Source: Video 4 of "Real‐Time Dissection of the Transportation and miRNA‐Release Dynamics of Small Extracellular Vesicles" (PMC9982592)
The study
The authors label small extracellular vesicles (under 200 nm) from human oral cancer cells (CAL27) with quantum dots, add them to cultured human umbilical vein endothelial cells (HUVECs), and follow single vesicles in living cells to study how the two interact.

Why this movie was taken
It follows an individual vesicle in a live endothelial cell; no inhibitor is mentioned for it. Vesicle membranes carry biotin and bind streptavidin quantum dots (QD 705, red), usually 2-4 per vesicle, so red spots report labelled vesicles. By the general live-imaging protocol, cells were incubated with vesicles for 10 min at 37 °C, washed, and filmed on a spinning-disk confocal microscope. Single panel, 512 by 512 pixels, 181 frames. A small yellow circle marks one spot, presumably the tracked vesicle. The white outlines are not explained for this movie; the large one probably marks the cell edge and the inner one the nucleus. Frame interval and scale are not given for this movie (200 ms is quoted for another recording in the paper).

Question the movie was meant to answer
Does the marked vesicle change position over time, and if so, by what path, how fast, and where is it at the end?

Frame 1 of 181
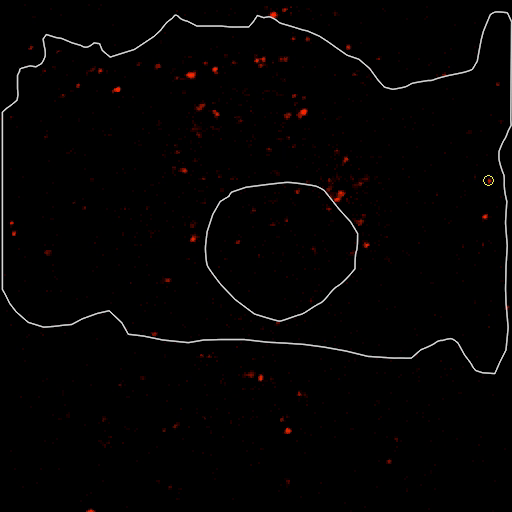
A HUVEC has been given small extracellular vesicles shed by CAL27 oral cancer cells, each carrying a few quantum dots on its membrane, and the question is how the endothelial cell handles one of them. In other cells, vesicles of this kind bind the plasma membrane, are taken up largely by endocytosis, and then ride inside endosomes. Those endosomes move slowly in peripheral actin, then are hauled by dynein along microtubules toward the nucleus, with kinesin pulling some back outward, and many end in late endosomes or lysosomes.

The cell already holds vesicles at many depths of this route. Signals are scattered from the margin to the nucleus, and several gather just outside the nuclear outline on the side facing the marked vesicle, as expected if some cargo was delivered inward during the incubation. Brighter spots probably are vesicles sharing an endosome, or simply carrying more dots. The few faint spots within the nuclear outline probably lie above or below the nucleus, or are noise. Signals outside the cell are likely on neighbouring cells or the substrate.

The marked vesicle is dim and sits close to the cell edge, far from the nucleus, so it is probably early in its journey. One frame cannot show whether it is internalised or still surface-bound, or whether it is moving.

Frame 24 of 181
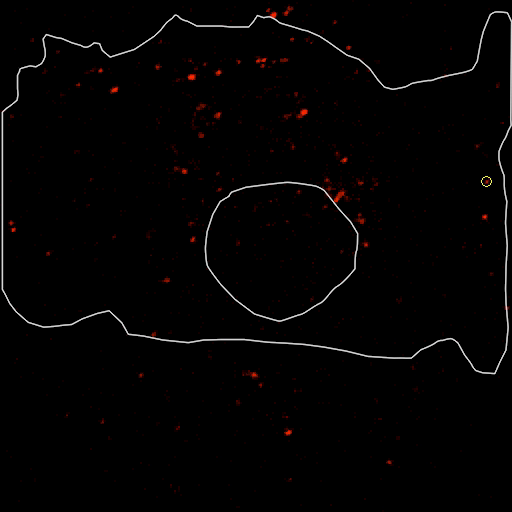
The marked vesicle is held near the cell edge. It has crept only a little inward, by less than the width of its circle, and the brighter vesicle beside it along the same margin has hardly moved. This is not yet a directed run. Confinement like this fits a vesicle tethered to a surface receptor, sitting in an endocytic pit, or inside an early endosome caught in the cortical actin mesh. The track cannot tell these apart, and without a frame interval the creep cannot be turned into a speed.

Most other vesicles also stay close to where they were, with small local shifts among those between the nucleus and the cell margin. The cluster beside the nucleus persists, so that cargo is probably docked or moving only short distances there. Faint signals, including those over the nucleus, come and go in place, which fits quantum dot blinking or movement through focus better than vesicles being taken up or lost.

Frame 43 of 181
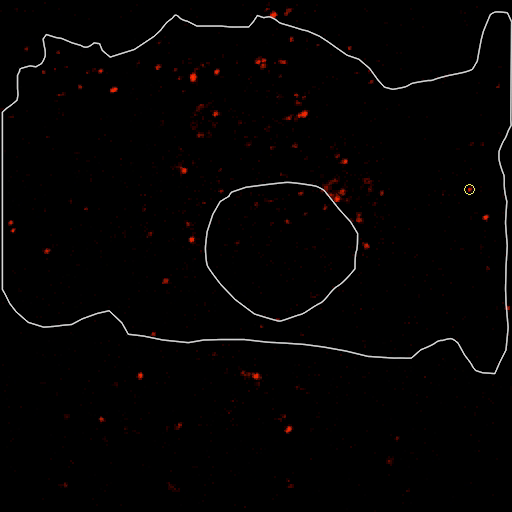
The marked vesicle appears to be leaving the edge zone and starting a faster inward movement. For most of the interval it kept creeping as before, by about half its circle's width. Then, between frames 40 and 43, it moved about a full circle width, roughly along the line to the nucleus. The brighter neighbour at the same margin stayed put, so cell retraction or stage drift cannot explain this.

A switch from slow to fast inward motion is what a vesicle-carrying endosome would show on escaping cortical actin and being picked up by dynein on a microtubule. That makes internalisation more likely than a surface tether, but one short step could also be brief diffusion after release, so a sustained straight run is needed to decide.

Cargo beside the nucleus remains clustered there, with only local rearrangement. Outside the cell, a bright particle comes and goes between frames 25 and 42, jumping by up to several circle widths between sightings. It is probably one unbound vesicle or aggregate diffusing in and out of focus in the medium, a clear contrast with the short, inward step of the marked vesicle.

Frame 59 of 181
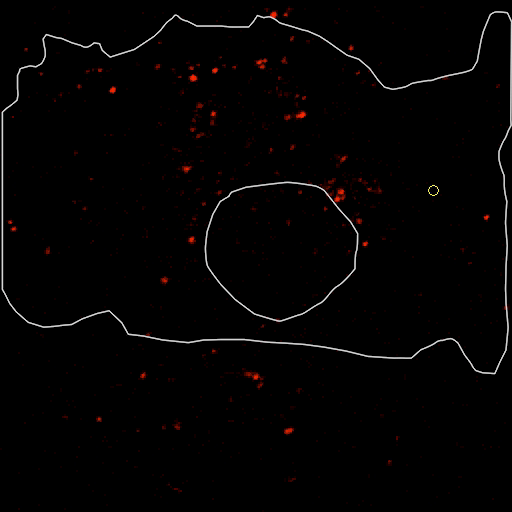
The marked vesicle is now being carried inward in runs broken by a pause, which supports motor-driven transport inside an endosome over brief diffusion after release. It advanced about three and a half circle widths along a nearly straight path, and now lies nearly halfway from the cell edge to the nucleus. It moved quickly until frame 48, shifted slightly sideways without advancing until 51, crept to 56, then stepped inward again. In other cells, dynein cargo pauses like this when motors detach, oppose kinesin or meet a filament crossing, so the sideways shift may be a change of microtubule track.

The bright neighbour still has not left the margin, so this cargo moves independently of the cell.

The vesicle dimmed after frame 48 and is barely or not visible in its circle from 54, probably through blinking or a change of depth. The later steps therefore rest largely on the tracking mark. Cargo beside the nucleus only jostles locally.

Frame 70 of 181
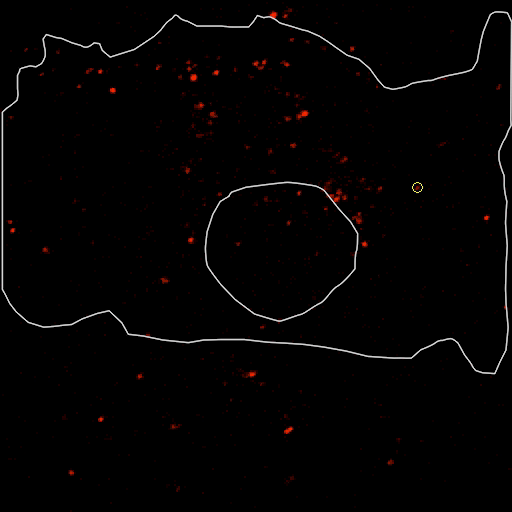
The marked vesicle paused again and then resumed its inward run, as expected of an endosome that motors carry in bursts. From frame 59 to 68 it gained only about half a circle width, with a small sideways drift and a slight step back around frame 66. Between 68 and 70 it advanced nearly a full circle width toward the nucleus. It is now just past halfway from the cell edge, closing on the outlying vesicles of the cluster beside the nucleus. The stall could reflect dynein opposed by kinesin, detachment from the microtubule, or an obstacle; the track cannot separate these.

The vesicle is faintly visible again from about 66 and clearer by 68. Its return on the expected path fits blinking or a temporary change of depth, and makes the unseen part of the track more credible, though relinking to another vesicle is not excluded.

The bright margin vesicle is still held in place, and cargo beside the nucleus shows no net movement.

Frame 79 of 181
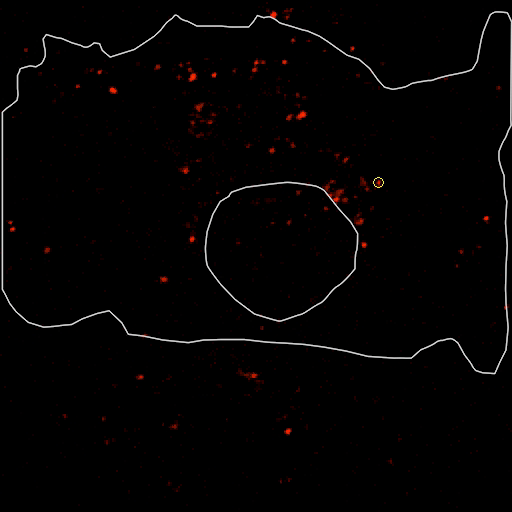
The endosome presumed to carry the marked vesicle makes its longest clearly followed run so far, then slows at the outskirts of the cargo gathered beside the nucleus. It covers nearly four circle widths, holding its speed along a slightly bending path until about frame 75, slowing by 77 and hardly advancing to 79. It is now roughly three quarters of the way from the cell edge to the nuclear outline.

The vesicle stays detectable throughout this run, so the inward transport no longer rests on the tracking mark alone. A sustained run in one direction strengthens the case for dynein on microtubules, and the bend could be a curved filament or a track switch. The slowing may mean the motors have detached or met crowded organelles, but two frames cannot distinguish arrival from another pause.

An outlying vesicle was already waiting near this spot. The two are seen as separate signals, the arriving one brighter, until 77, so the arrival itself is unlikely to be a mix-up, although the older signal is not resolved at 78–79.

The margin neighbour remains in place, and the cargo beside the nucleus keeps jostling locally.

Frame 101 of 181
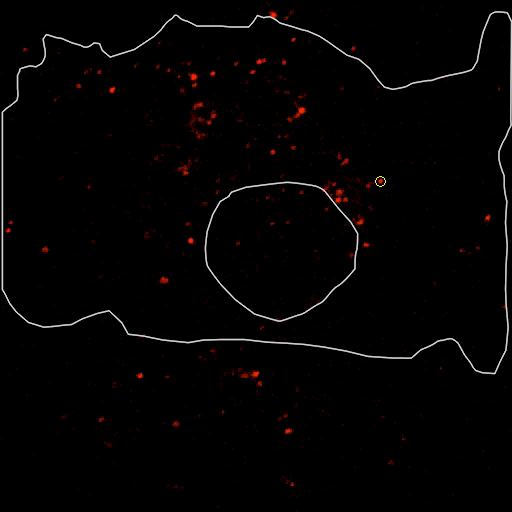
The endosome presumed to carry the marked vesicle has stopped its inward run and is held at the outskirts of the cargo beside the nucleus. From frame 79 to about 88 it shifts inward by roughly a quarter of its circle's width, then drifts back by nearly half a width, ending slightly farther out than it began. This is its longest halt since leaving the cell edge, so the slowing seen at frame 79 was a real stop. The vesicle stays detectable throughout, so blinking does not explain the stall.

The outward drift is weak evidence for kinesin. The margin neighbour and a vesicle beside the nucleus also shift outward, by about a third as much, so slight movement of the cell or stage accounts for part of the return and for most of the small net change. The remainder could be jiggling against a tether or crowded organelles, disengaged motors, or motors still pulling against resistance; in other cells most vesicle pauses are of that last, motor-engaged kind [PMC12937800]. The track cannot separate these. The perinuclear cargo also only jostles locally. The vesicle may be docked, but earlier pauses ended in new runs, so arrival is not established.

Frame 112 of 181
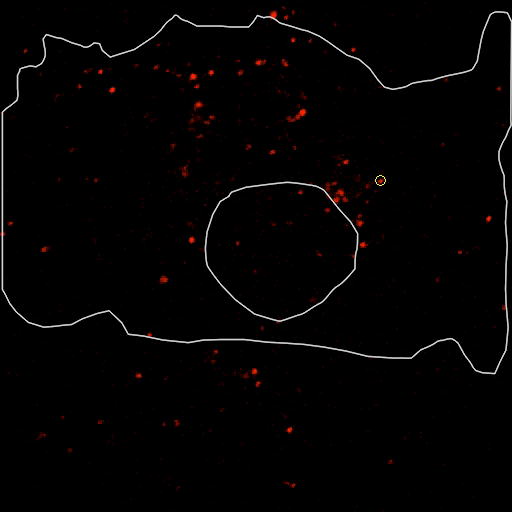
The endosome presumed to carry the marked vesicle remains parked at the outskirts of the cargo beside the nucleus. It wavers by only a fraction of its circle's width and shows no net progress. The slight outward drift in the last note did not continue, which further weakens the case for kinesin having taken over.

The halt has now lasted over 30 frames, far longer than the mid-route pauses and approaching the time spent near the cell edge before the first run. A stop this long fits tethering among organelles or prolonged motor disengagement better than a brief microtubule track switch, though motors stalled against resistance would look the same. The vesicle dims briefly around frames 103 and 108 but reappears in the same place, probably from blinking or slight focus changes, so dimming is not evidence of cargo breakdown or release.

The margin neighbour also stays put. One bright vesicle beside the nucleus edges about a quarter of a circle width closer to the nuclear outline, and the rest of the cargo there only rearranges locally. The marked vesicle may be docked, but a further run remains possible.

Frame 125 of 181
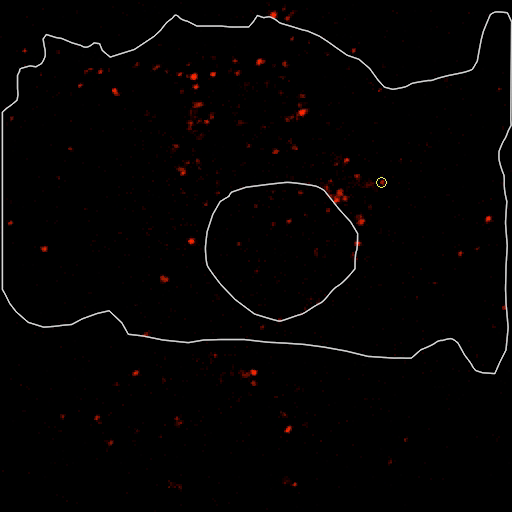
The endosome presumed to carry the marked vesicle is still held at the outskirts of the cargo beside the nucleus, shifting by only a fraction of its circle's width with no inward progress. The halt has lasted about 46 frames, now slightly longer than the slow phase near the cell edge. That adds weight to tethering or sustained motor disengagement, though balanced motors still cannot be excluded. The vesicle weakens around frame 119, is clearer at 121 and dims again by 125 in nearly the same place, so it has probably not been lost or broken down.

One vesicle at the nuclear margin steps about half a circle width toward the nucleus between frames 116 and 121, then stays there. Its neighbours do not make the same step, so this is probably a brief local movement of one endosome rather than cell or stage drift. It appears to reach the nuclear outline, but a projected position cannot show nuclear entry. The vesicle at the cell margin remains in place.

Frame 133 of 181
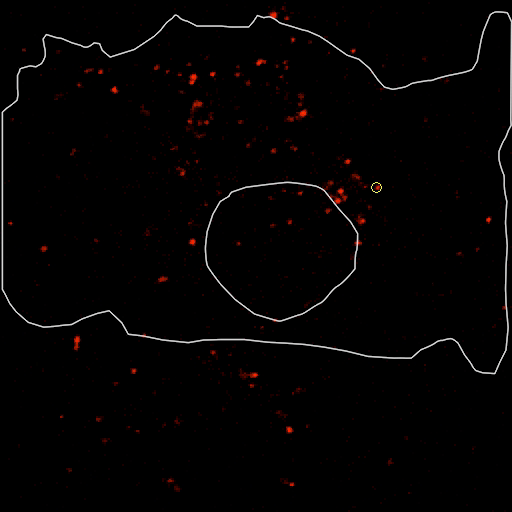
The endosome presumed to carry the marked vesicle has loosened from its long halt, making one short step rather than a sustained run. It wavers in place until about frame 129, starts to shift by 130, moves roughly half its circle's width by 132, and hardly changes by 133. The cargo beside the nucleus and the margin neighbour do not make this step, so cell or stage drift cannot explain it. The vesicle stays detectable and is clearer at the end, so the step does not rest on the mark alone.

The movement runs obliquely, partly toward the nucleus and partly along its side. Motors may have briefly re-engaged, perhaps on a different microtubule, or a tether may have slackened; one step cannot tell these apart. Permanent docking now looks less likely.

Bright particles appear for a single frame at the upper cell edge and outside the cell, probably unbound vesicles or aggregates drifting through focus.

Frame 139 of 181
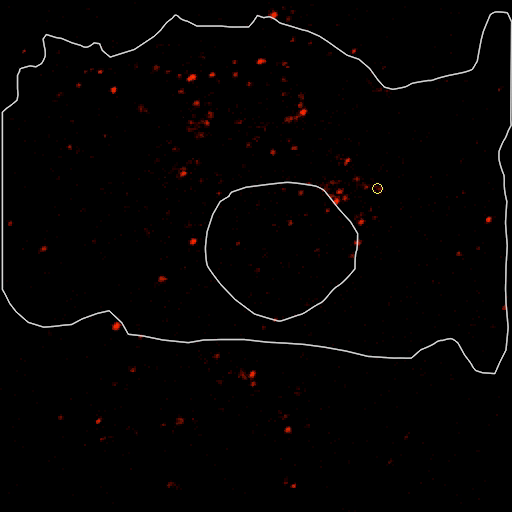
The endosome presumed to carry the marked vesicle has not turned its short step into a run; it is confined again at the outskirts of the cargo beside the nucleus. It shifts by about half its circle's width, mostly sideways to the nuclear direction, by frame 136, then drifts back and ends at 139 almost where it was at 133. Such a reversible excursion fits an endosome jiggling on a loose tether or among crowded organelles better than re-engaged dynein, so the previous step is weaker evidence against docking than I suggested. The vesicle is dim at 139, making that position less certain. The margin neighbour and perinuclear cargo show no net movement.

Bright signal appears intermittently along the lower cell edge, at changing positions on both sides of the outline. This is probably an unbound vesicle or aggregate diffusing in the medium through focus, though it could be several. Its brief overlap with the cell does not show uptake.

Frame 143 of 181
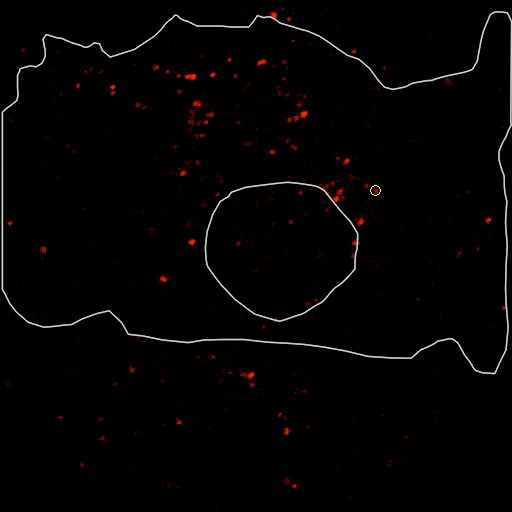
The endosome presumed to carry the marked vesicle is still confined at the outskirts of the cargo beside the nucleus. Its mark moves very slightly outward by frame 141, then back by 143, for a net change of about a quarter of the circle's width, obliquely toward the nucleus. The outward part is unreliable, because the vesicle nearly vanishes at 141. It is visible again by 142 and clearer at 143, close to where it faded, which fits blinking or a small focus change rather than loss of its label.

So small a change is no evidence of a motor run, and it supports the view that the endosome is loosely tethered or caged by neighbouring organelles. It has now spent more than 60 frames in this zone, with only short excursions since frame 79. A fainter vesicle lies less than a circle width away on its nuclear side, so further inward movement would bring the two signals together.

The margin neighbour and the perinuclear cargo also stay in place. The bright particle at the lower cell edge is gone by 141, so it did not stay bound there and probably was passing through focus in the medium.

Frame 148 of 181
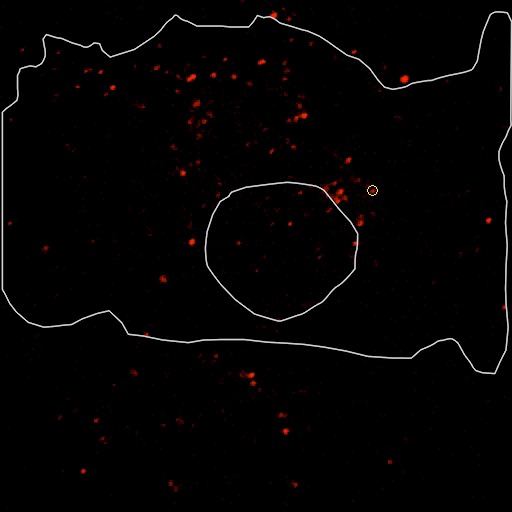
The endosome presumed to carry the marked vesicle shifts a little farther toward the nucleus and meets a fainter vesicle that has been sitting just inside it, without escaping the outskirts of the perinuclear cargo. Between frames 143 and 144 it moves inward by nearly half its circle's width. At 145–146 its signal and the neighbour's can no longer be told apart, so the mark's farthest inward point, about three quarters of a width, may partly reflect that overlap rather than real travel. By 147 the two are separate again, and the marked vesicle ends at 148 about a quarter of a width farther in than it began. The neighbour reappears where it was, so the encounter gives no sign of lasting fusion or docking between them, although an exchange of identity while they overlapped cannot be excluded.

Bright cargo at the nuclear margin and the neighbour at the cell edge do not share this movement, so it is not cell or stage drift. A small inward shift that is partly given back fits a loose tether or a cage of crowded organelles. A brief dynein pull that failed to hold against resistance would look much the same.

Outside the upper cell edge, a bright particle is present at 147 and moves slightly closer to the outline by 148. It is probably a vesicle or aggregate in the medium; two frames cannot show whether it is binding the cell.

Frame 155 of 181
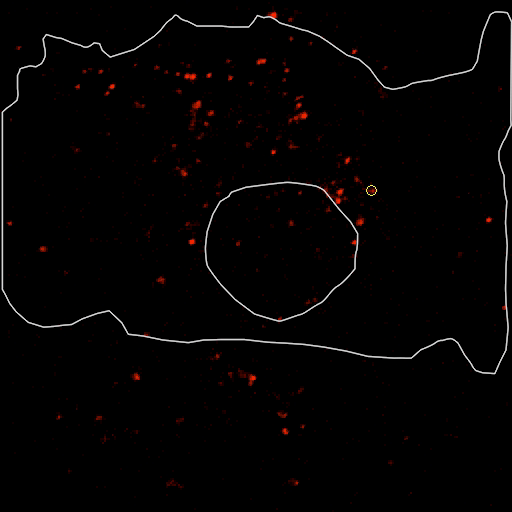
The endosome presumed to carry the marked vesicle remains caged at the outskirts of the cargo beside the nucleus. It slips outward by about a fifth of its circle's width just after frame 148, stays there until 154, then moves back by a similar amount and ends almost where it began. The vesicle is faint at times but remains detectable, so the lack of progress is not an artefact of losing the label. The earlier inward excursion was therefore not the start of a run. Movements this small could be thermal jiggling on a tether, weak motor activity or localisation error, and the track cannot separate them.

The neighbour at the cell margin and the cargo beside the nucleus also keep their places. The bright particle outside the upper cell edge is already gone at frame 149, so it gives no evidence of stable binding and was probably passing through focus in the medium.

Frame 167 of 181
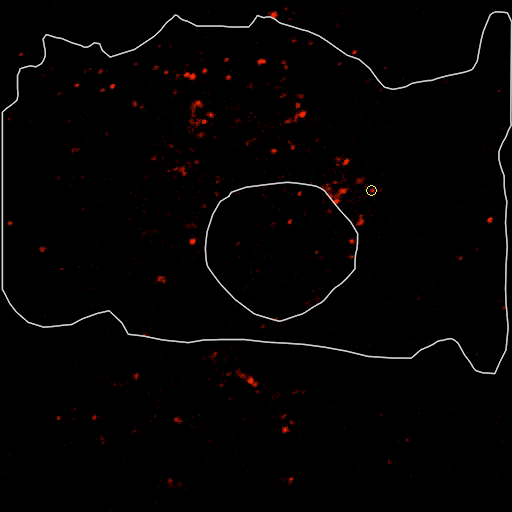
The endosome presumed to carry the marked vesicle is still caged at the outskirts of the cargo beside the nucleus. It slips by less than a fifth of its circle's width toward the nucleus by frame 159, returns by about 163, and ends at 167 where it was at 155. Its signal is detectable throughout and clearer from 163, so label loss does not explain the lack of progress. The confinement has now lasted almost 90 frames, nearly half the movie, with even the excursions of frames 130 to 148 fading out. That favours tethering or crowding over a motor pause, though balanced motors remain possible.

Cargo near the nucleus shifts and flickers locally without net delivery, and the margin neighbour stays in place.

Outside the cell, a bright particle appears at 163, lies closer to the projecting edge at 165 and is gone by 167. It was probably drifting through focus, with no sign of lasting attachment.

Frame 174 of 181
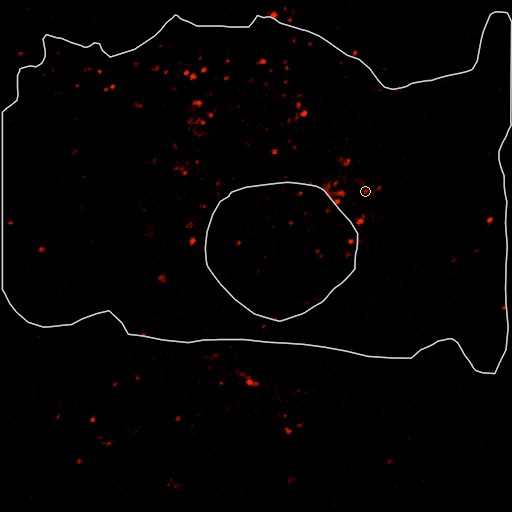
The endosome presumed to carry the marked vesicle makes another short inward move at the outskirts of the cargo beside the nucleus. It stays put until about frame 169, shifts steadily toward the nucleus until 173, then hardly advances by 174, for a net gain of about 0.6 of its circle's width. The margin neighbour and bright perinuclear cargo do not follow, so cell or stage drift is not the cause.

This shows that the confinement was not fading into complete immobility, as I implied at frame 167. A brief dynein pull is plausible because the shift builds over several frames, and no overlap with the inner neighbour exaggerates it as at 145. It is the farthest in the vesicle has been, but by only a fraction of a circle width, so slack in a tether or cage would also explain it. The vesicle remains detectable and stays the brighter signal, while a fainter one behind it, clearer from 172, does not move in with it. That second signal is probably another vesicle blinking or coming into focus. Only a move well beyond this range would indicate real escape.

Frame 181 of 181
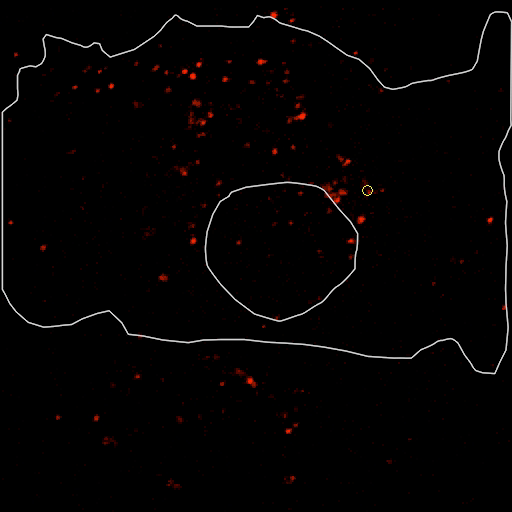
The endosome presumed to carry the marked vesicle gives back part of its last inward move and ends the movie still caged at the outskirts of the cargo beside the nucleus. It slides outward by about 0.4 of its circle's width by frame 179–180 and stays there at 181; the tracking mark steps back inward at 181, but the visible signal does not follow it. The margin neighbour holds its place. The return weakens the case for a lasting dynein pull at 169–173 and fits slack in a tether or cage, though motors stalled against resistance remain possible. The vesicle is faint from 178 to 180, so the last positions are less certain, and the second signal still lies just outside its circle.

Overall, the vesicle crept at the cell edge, travelled inward in bursts until about frame 79, then stayed confined for over 100 frames. Within that zone its small moves still add up to about one circle width closer to the nucleus, and it ends about three widths from the nuclear outline. That fits endocytic uptake and microtubule transport to a perinuclear holding zone. Neither motors nor compartment are labelled, and speed in real units is unavailable. Nothing here shows cargo release.

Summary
The HUVEC appears to take up a CAL27 vesicle at its margin and carry it toward the nucleus. In other cells, endocytosed vesicles ride in endosomes that leave the cortical actin and are hauled inward along microtubules by dynein, with kinesin opposing. The movie fits that scheme, although motors, filaments and compartments are unlabelled.

From frame 1 to about 40 the marked vesicle crept near the cell edge, probably confined at the surface or in cortical actin. A faster inward step came at frames 40–43. Bursts and pauses followed, notably a near stall at 59–68 and the longest run at 70–79, as expected of motor-driven cargo. The authors present a close-up of this same vesicle as a typical "slow-fast-slow" journey (Supplemental Video 5); quantum-dot-labelled viruses have shown a similar sequence along microtubules [PMC6362069].

From about frame 79 to 181 the vesicle stayed at the outskirts of the perinuclear cargo. Its short, partly reversed excursions brought it only about one circle width closer to the nucleus. They suggest a loose tether or crowding, though motors still engaged and pulling against resistance could look the same, as in pauses of other vesicles [PMC12937800]. A neighbouring vesicle stayed at the margin throughout, drifting outward by only about half a circle width, so the cell itself did not carry the vesicle inward.

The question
Yes, the marked vesicle changes position. It travels from the cell edge to the perinuclear zone on a nearly straight, slightly bending path, covering about 11 circle widths net, 10 of them by frame 79. Frames 1, 70 and 79 show the inward journey; 79–181 show the halt. It averages roughly 0.23 circle widths per frame from 43 to 79, about 0.4 in the 70–79 run, and only about 0.01 net afterwards. It ends about three circle widths outside the nuclear outline.

The movie answers path and endpoint fairly clearly, but speed only relatively, because scale and frame interval are missing. One frame in six repeats the one before, so true steps between recorded images are about a fifth larger than these averages. Identity is less certain where the label faded (54–66), where the signal merged with a fainter neighbour (145–146), and beside a second signal late on.

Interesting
Two vesicles at the same margin had different fates: one left around frame 40, while its brighter neighbour remained to 181. Uptake or release from cortical actin may be the limiting step. The difference is clear, the cause a guess. A surface-quenching or acid-wash test, with actin and Rab5 labels, would separate them.

Cargo close to the nucleus lies on one side of it from frame 1, and the marked vesicle stops at that cluster's edge. This may reflect the microtubule-organising centre or a late-endosome zone. The asymmetry is clear, its meaning uncertain. In the companion Video 3, most cargo lies well out from the nucleus, yet the followed vesicle also travels inward and slows outside the nucleus, so a visible perinuclear cluster may not be needed to stop it. Labelling the centrosome, Golgi and LAMP1, then adding nocodazole, would test this.

A vesicle outside the nuclear outline at frames 1 and 70 reaches it by 125 and lies inside it by 181, moving more than a circle width, while nearby cargo barely moves. It may pass over or under the nucleus, or the nucleus may shift beneath a fixed outline. The movement is clear, but nuclear entry is not shown. Z-stacks with a live nuclear-envelope marker would decide.

